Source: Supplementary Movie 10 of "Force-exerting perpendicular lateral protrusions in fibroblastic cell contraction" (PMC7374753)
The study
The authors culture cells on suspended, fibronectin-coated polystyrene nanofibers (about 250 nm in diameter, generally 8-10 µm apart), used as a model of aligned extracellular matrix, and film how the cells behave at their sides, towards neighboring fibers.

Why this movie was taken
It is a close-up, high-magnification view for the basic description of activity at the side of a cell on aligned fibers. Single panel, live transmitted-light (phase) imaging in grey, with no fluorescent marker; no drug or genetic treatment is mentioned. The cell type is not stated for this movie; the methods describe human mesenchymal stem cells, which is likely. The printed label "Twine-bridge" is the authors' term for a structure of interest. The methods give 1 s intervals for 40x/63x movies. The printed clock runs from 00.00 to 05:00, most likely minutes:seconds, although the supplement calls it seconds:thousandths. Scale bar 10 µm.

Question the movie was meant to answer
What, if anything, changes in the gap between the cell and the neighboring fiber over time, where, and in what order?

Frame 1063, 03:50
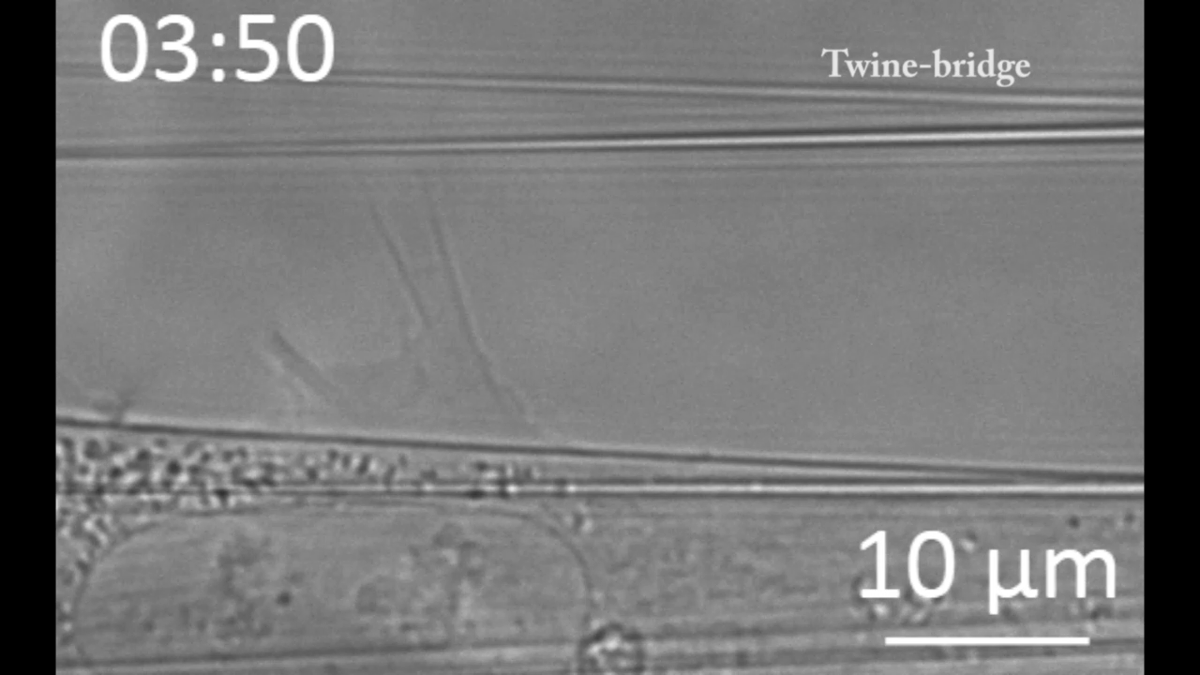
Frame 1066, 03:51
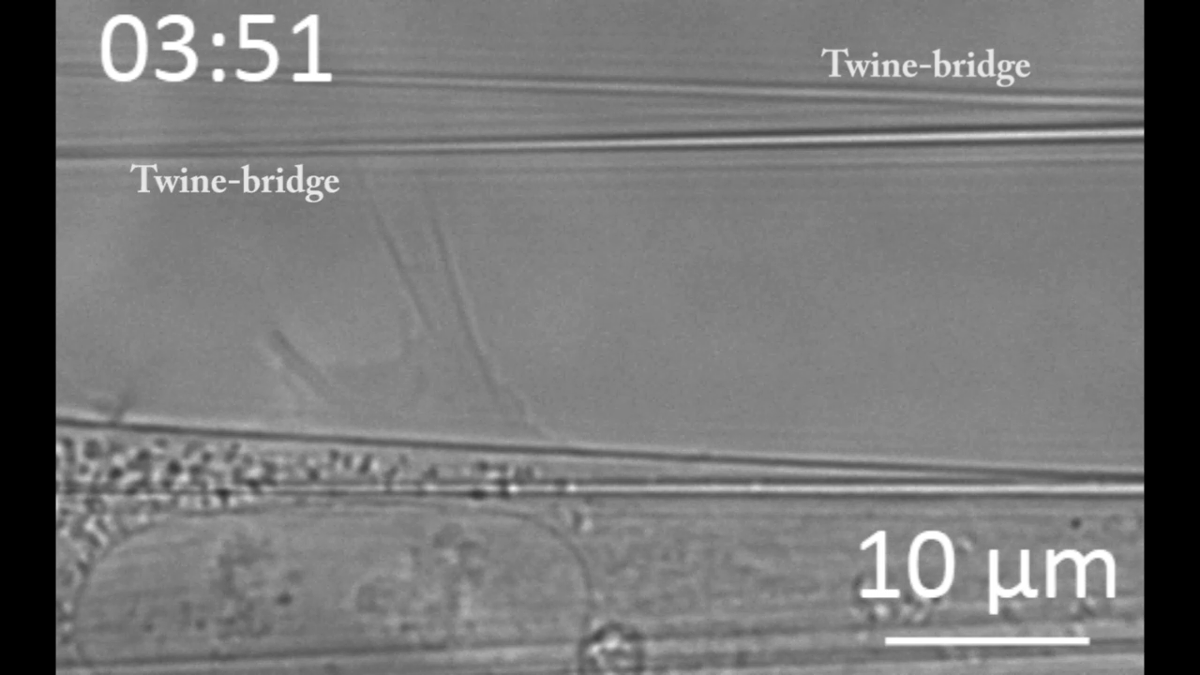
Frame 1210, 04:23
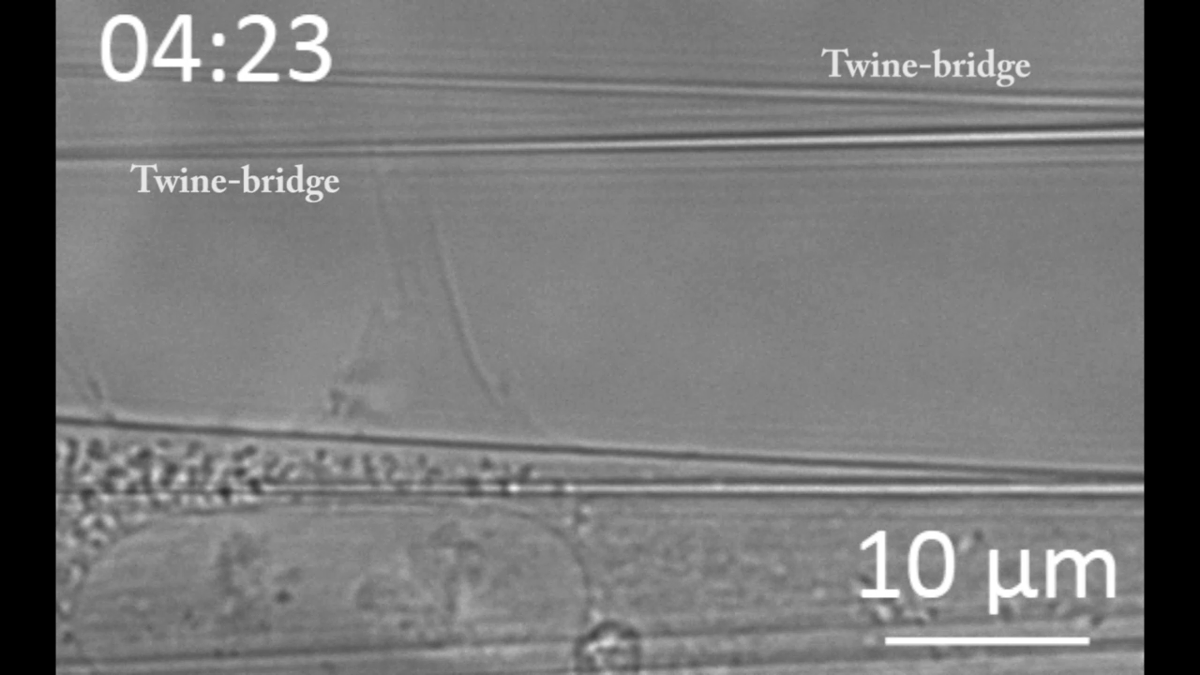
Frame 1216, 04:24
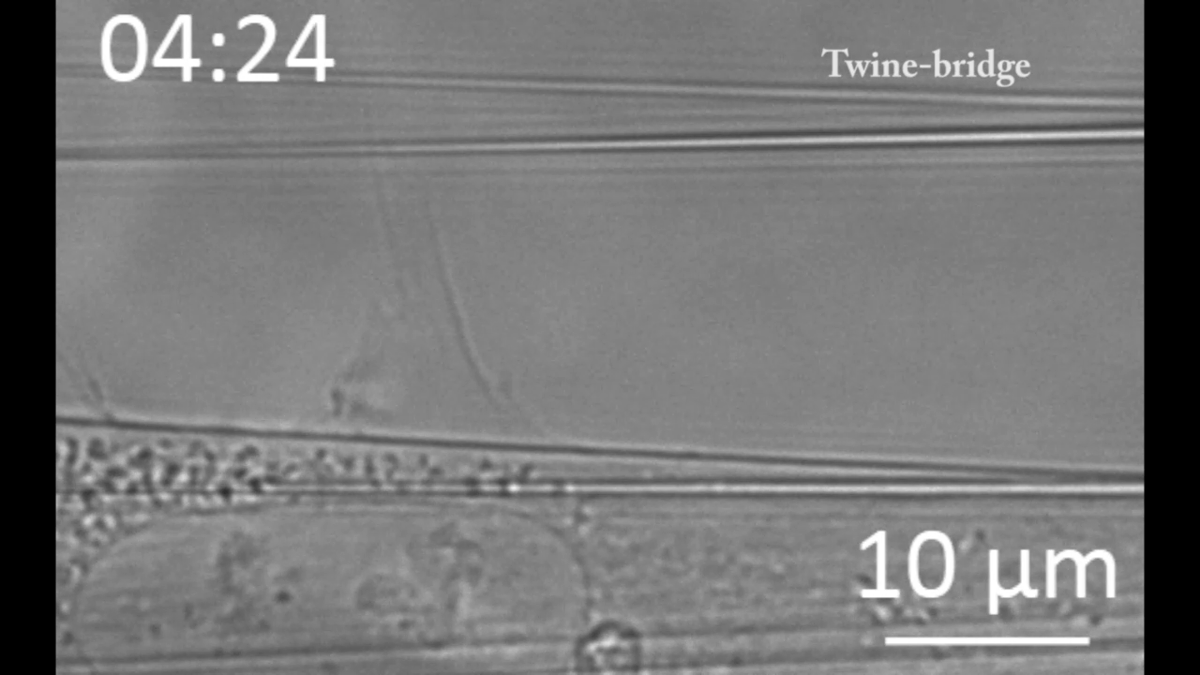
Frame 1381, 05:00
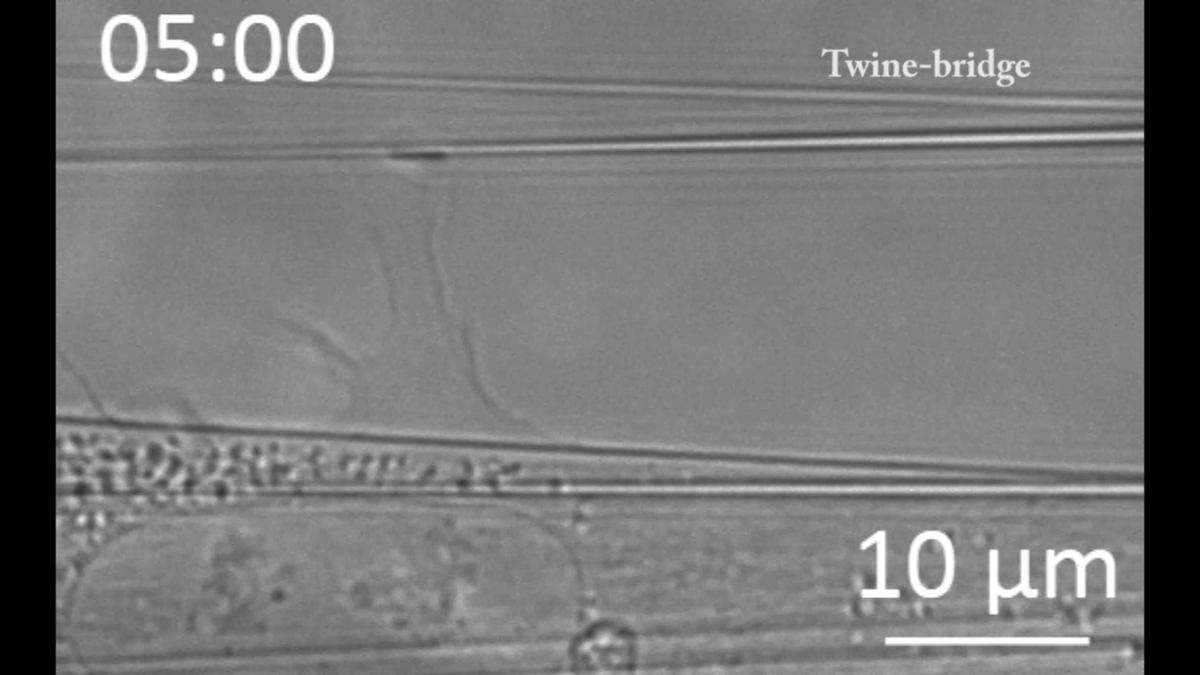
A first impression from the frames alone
An inverted V past the fiber sinks and leaves a dark patch: folded thread, joined tips, or a small sheet rolling over the fiber. Seen: a thread beyond the fiber becomes an inverted V by 04:44-04:51, with its peak about 2.5 µm past the fiber and its feet about 3 µm apart. It then sinks, and a dark patch about 3 µm long lies on the fiber at 05:00. The foot spacing resembles the roughly 2.3 µm neck between the two strands. Inference: besides one thread folding back, the V could be two overshooting tips that met, or the margin of a sheet passing over the fiber between the strands and then wrapping round it. The last option would mean that the bridge gains its hold by rolling a lamella over the fiber, not by point contacts. The patch has far more contrast than any strand, which suggests gathered membrane, although focus could add to this.

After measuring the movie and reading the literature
A thin sheet appears to fold onto the fiber
In one event, as a cell bridges to the next fiber, what looks like a small thin sheet reaches past that fiber, draws back and ends as a dark 3 µm patch, first on the fiber's far edge and then, in the last image, on its near edge.

This is one event in one movie. Depth, membrane identity, adhesion and persistence could not be tested.

A cell on parallel suspended fibers throws two thin strands to the next fiber and begins to fill the gap. In the last 25 s something happens beyond that fiber. The left strand overshoots it, and from frames 1282-1291 a second line runs from the overshooting thread down to where the right strand crosses, making an inverted V with its peak about 2.5 µm past the fiber. The first reader's observation is correct.

The V looks filled. Its interior is darker than neighboring columns by about 1.5 to 2.5 grey levels, and the box measure departs from baseline by 3.5 to 10 SD. That box was partly crossed by the right limb and overshoots baseline at 1378, so the measure is supportive, not decisive. The V rounds into an arch by 1354-1363, which suits a sheet better than a folded thread. Filled sheets with dark folds occur at the cell's own side in Movie 8.

The patch builds on the far edge of the fiber in four distinct images (1360-1375). Far-side area and fiber darkening rise together until 1366, and only then does the area fall as the darkening grows. In the last distinct image the patch, about 2.9 µm long, lies 0.35 µm nearer the cell, without contrast reversal and without change in the fiber's flanks. Its contrast after subtraction is nearly three times that of the darkest strand, though in raw grey it is only moderately darker than the fiber's own fringe elsewhere. No other dark run on the fiber exceeds 14 px, against 57-59 px here.

The best account is a small lamella drawing back onto the fiber (about 60%), possibly rolling partly round it (about 35%). Seen: V, arch, patch, far-then-near order. Inferred: sheet and wrapping. Untested: that membrane gathers, adheres or gives the bridge its hold.

The paper shows the arch, unlabelled, in what appears to be the same event (Fig. 3, Example 1, step vi), and plots widening along the fiber (Fig. 4a). The text and supplements read do not describe the sheet or its return. The nearest published result is coiling of leading-edge ruffles round suspended fibers (PMC10497540; also PMC9982589). What would be new is only the setting: the first contact of a lateral bridge. None of the five other movies repeats it, and the one comparable movie, a single strand for 31 s, lacks it. Fast three-dimensional imaging with membrane and paxillin labels would decide.

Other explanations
One thread folding back or lying along the fiber (about 18%): for, the authors' cartoon draws a hooked tip along the fiber, threads overshoot in Movie 9, and the fill measure is imperfect; against, darker interior and broad rounded arch.

Two overshooting tips that met, without a sheet (about 10%): for, two limbs and two strands; against, continuous right margin from the peak and darker interior.

Other or undecided, including a structure above or below the fiber that does not touch it (about 10%): for, no z information; against, patch confined to the fiber line.

Within the sheet reading, the far-to-near step may be tilting, local refocusing or curling of the patch, not movement round the fiber (the remaining 25 of the 60%): for, one image, no depth; against, no contrast reversal and unchanged fiber flanks.

Pure artefact (about 2%): duplicates identified, control boxes quiet.

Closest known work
Nearest: PMC10497540 (opened, passages): leading-edge ruffles coil round suspended fibers, seen in 3D by light-sheet imaging and modeled by bending and adhesion energy. Same: sheet-like membrane turning round a suspended fiber. Differs: cell already on that fiber, leading edge, one turn about 350 s, whereas here a step of about 1 s at a new contact.

PMC9982589 (opened, passages): protrusion tips wrap around 135 and 500 nm fibers; coil width is lower without IRSp53. Differs: protrusion growing along the fiber, no two-strand bridge.

PMC7374753 (source, opened): arch pictured, widening along the fiber plotted, not explained.

Left as new, if true: the sheet passing a neighboring fiber and folding back at the first foothold of a lateral bridge. Not found in searches, which cover only open titles and abstracts.

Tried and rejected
Focus change of the whole view: flank profiles unchanged from 1369 to 1381. Fast fiber deflection: flank shift stable at 1363-1378; directly under the patch untested. A slow uniform fiber shift of about 6 px (0.3 µm) toward the cell from frame 700 to the end was removed by alignment and not separated into stage drift and pulling. Patch as a usual result of strand crossing: no long dark run earlier in this movie. Movie 9 numeric minimum: not used, because it was read as the arrow overlay. Corrected on review: interior fill is weaker than first stated (limb within the box, overshoot at 1378); area and darkening rise together until 1366; the near-edge stage is one distinct image.

